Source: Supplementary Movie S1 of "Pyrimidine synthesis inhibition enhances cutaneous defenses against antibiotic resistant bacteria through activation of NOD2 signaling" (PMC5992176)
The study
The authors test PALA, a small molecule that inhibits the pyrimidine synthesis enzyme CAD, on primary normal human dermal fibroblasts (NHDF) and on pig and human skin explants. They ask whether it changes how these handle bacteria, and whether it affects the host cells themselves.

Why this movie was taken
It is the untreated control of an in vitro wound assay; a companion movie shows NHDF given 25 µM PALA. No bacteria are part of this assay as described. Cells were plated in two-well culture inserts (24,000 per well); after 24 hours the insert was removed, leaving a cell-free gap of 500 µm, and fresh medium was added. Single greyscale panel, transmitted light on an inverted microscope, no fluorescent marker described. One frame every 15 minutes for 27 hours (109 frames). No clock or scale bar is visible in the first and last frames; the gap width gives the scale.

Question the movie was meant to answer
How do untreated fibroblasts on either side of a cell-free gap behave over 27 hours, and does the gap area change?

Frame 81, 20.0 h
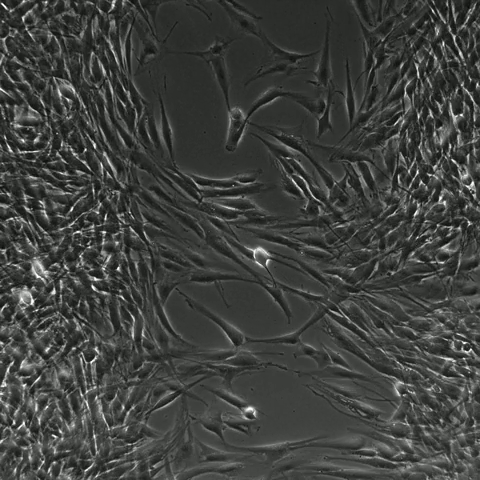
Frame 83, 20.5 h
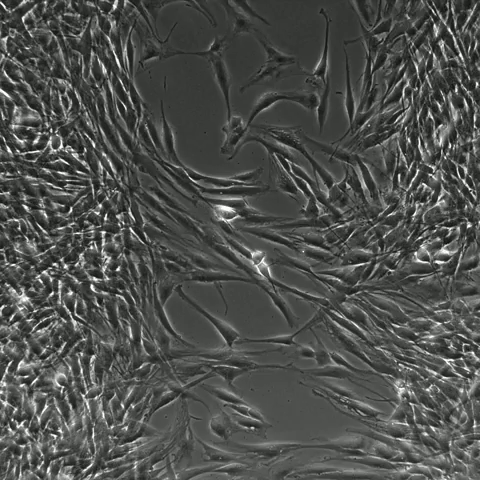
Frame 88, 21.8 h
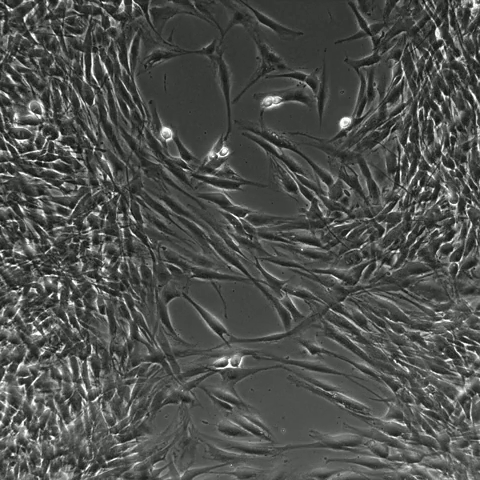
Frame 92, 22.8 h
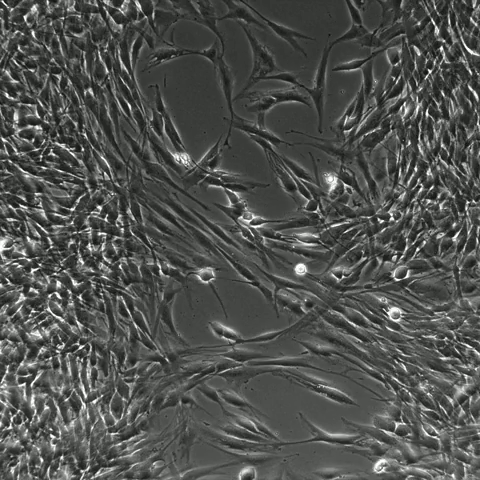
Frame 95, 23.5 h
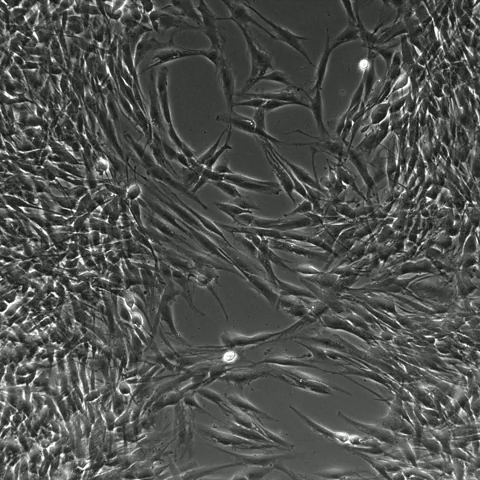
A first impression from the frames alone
Late rounding often comes in adjacent pairs. Seen: separate neighbouring cells round together repeatedly, not only in the bridge twins at 24.2-24.5 h. Examples are two cells right of the middle pocket at about 18.5 h, two at the upper right at 18.5 h, two at the lower right at 22.2 h and two compact bodies near the bridge's lower right end at 25.0 h. Some pairs could be single doublets caught late, but the bridge twins were separate cells beforehand. Established: sister cells often have correlated cycle times. Inference: pairs may be sisters born before or early in the movie that stayed together, or neighbours entering mitosis through a shared local cue. Sister synchrony would make the gap population strongly clonal.

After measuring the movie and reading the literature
Paired late divisions barely exceed chance
Skin fibroblasts closing a gap sometimes divide side by side at the same time, only slightly more often than chance predicts, although in the one family followed from birth the two sister cells did divide within about half an hour of each other some 15 hours later.

Fibroblasts round up to divide, and late in this movie neighbours sometimes round together. The first reader asked whether such pairs are sisters still in step, which would make the gap strongly clonal.

First, what could not be done or came out against that idea. I could not trace the five named pairs to a common birth, because cells overlap and carry no label. In the former gap, close pairs within half an hour numbered 10 against 9.9 expected by chance. In the PALA-treated well they numbered 23 against 26, and in both wells together 45 against 43.

The pairs themselves are real: 5 of 5 named examples are two separate cells. But divisions come in waves. I kept 167 after screening candidates by eye, with a quiet middle and a steep late rise. In such a rise neighbours coincide by accident. Shuffling division times over the observed positions predicts about 16 close pairs among the 80 divisions from f73 to f102; 22 were seen (p=0.06-0.09).

Several results go against a pure chance reading. The untreated well leans upward in most versions. Restoring one division I had missed gives 36 pairs against 26-28 (p=0.03-0.06), and a wider window gives 60 against 49 (p=0.05). These values are not corrected for the many versions tried. An automatic count gave p=0.006 but counted some divisions twice; with stricter merging it is 0.10-0.22.

The most informative test was to follow a family forward. A gap-edge cell divides at about 5.5 h. One daughter stays at the pocket rim; the other, marked by bright granules, crawls up the edge until they are roughly 200 um apart. Both round up and divide near 20.5-21 h, within about half an hour of each other. This is direct sister synchrony, in 1 of 1 completed family. Random late divisions would agree this well about 15% of the time, so it is suggestive only. These sisters divided 57 px apart, outside my main window, so a neighbour test can miss sisters. It is also insensitive: planted pairs are found reliably only at about 30% of divisions.

The paper shows closure, toxicity and bulk proliferation in Fig. 2, not division timing. Sister correlation is long known. I conclude that most late pairs are probably coincidence within a division wave, with some sister synchrony likely mixed in. How much is untested, the cause of the wave is untested, and strong clonality is unsupported.

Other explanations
1) Sisters kept in step explain most pairs (about 0.2). For: 1 of 1 completed family divided within about 2 frames after about 15 h; S1 leans up; sister correlation is established in print. Against: none of the 5 named pairs was traced to a common birth; shortest-distance pairs at chance (4 vs 3.8); S2 at chance. Traces: the left cell of the 18.5 h pocket pair is separate back to f30 and beside a parallel spindle to f14, its partner ambiguous near f46-55; the left upper-right cell came up from below after f60, partner's origin unresolved; bridge twins are lost in the strap. Sisters born before filming stay possible.
2) Shared local cue (about 0.1). For: a visible cluster at the upper-pocket rim, f88-91. Against: burst scan p=0.21 or higher in S1; gap at chance.
3) Single doublets mistaken for pairs (about 0.02 for the named cases): 5 of 5 are two cells. It does inflate automatic counts.
4) The f83 brightness step (about 0.02): detection is normalised and daughters are visible. The traced family divides close to this step, but its doublet and daughters are clear.
Strong clonality of the gap cells: not supported by any measurement here.

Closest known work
Nearest opened: PMC13473582, human bone marrow stromal cell colonies; division timing more synchronised than independent cells allow, and sister correlation cited as known since the 1950s. Same: primary human stromal cells, sisters in step. Differs: clonal colonies, no wound. PMC7018508 (opened): sisters have similar cycle lengths in many cell types; no spatial differences in cycle length in neuroblastoma lineages. Abstract only: PMC6299096, sister fates alike and not due to proximity; PMC9822260, interdivision-time correlations. What is left as new: one dermal fibroblast sister pair dividing together while apart at a gap edge, n=1, and no demonstrated pairing excess. Searches found no paper on pairing of mitoses in fibroblast gap assays.

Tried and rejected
Simple brightness detection: swamped by refractile cells. Uncurated p=0.006: repeat hits included. Bridge twins as daughters of the f38 or f48 division: could not be followed. Local burst: negative. Forward traces of the f13, f29 and f33 divisions: begun, none carried to a second division. My first draft said no pair had been traced to a shared birth; checks corrected that. Limits: one unblinded observer; distances below about 16 px untestable because detections were merged; the restored division was noticed inside a cluster, which biases its inclusion upward.

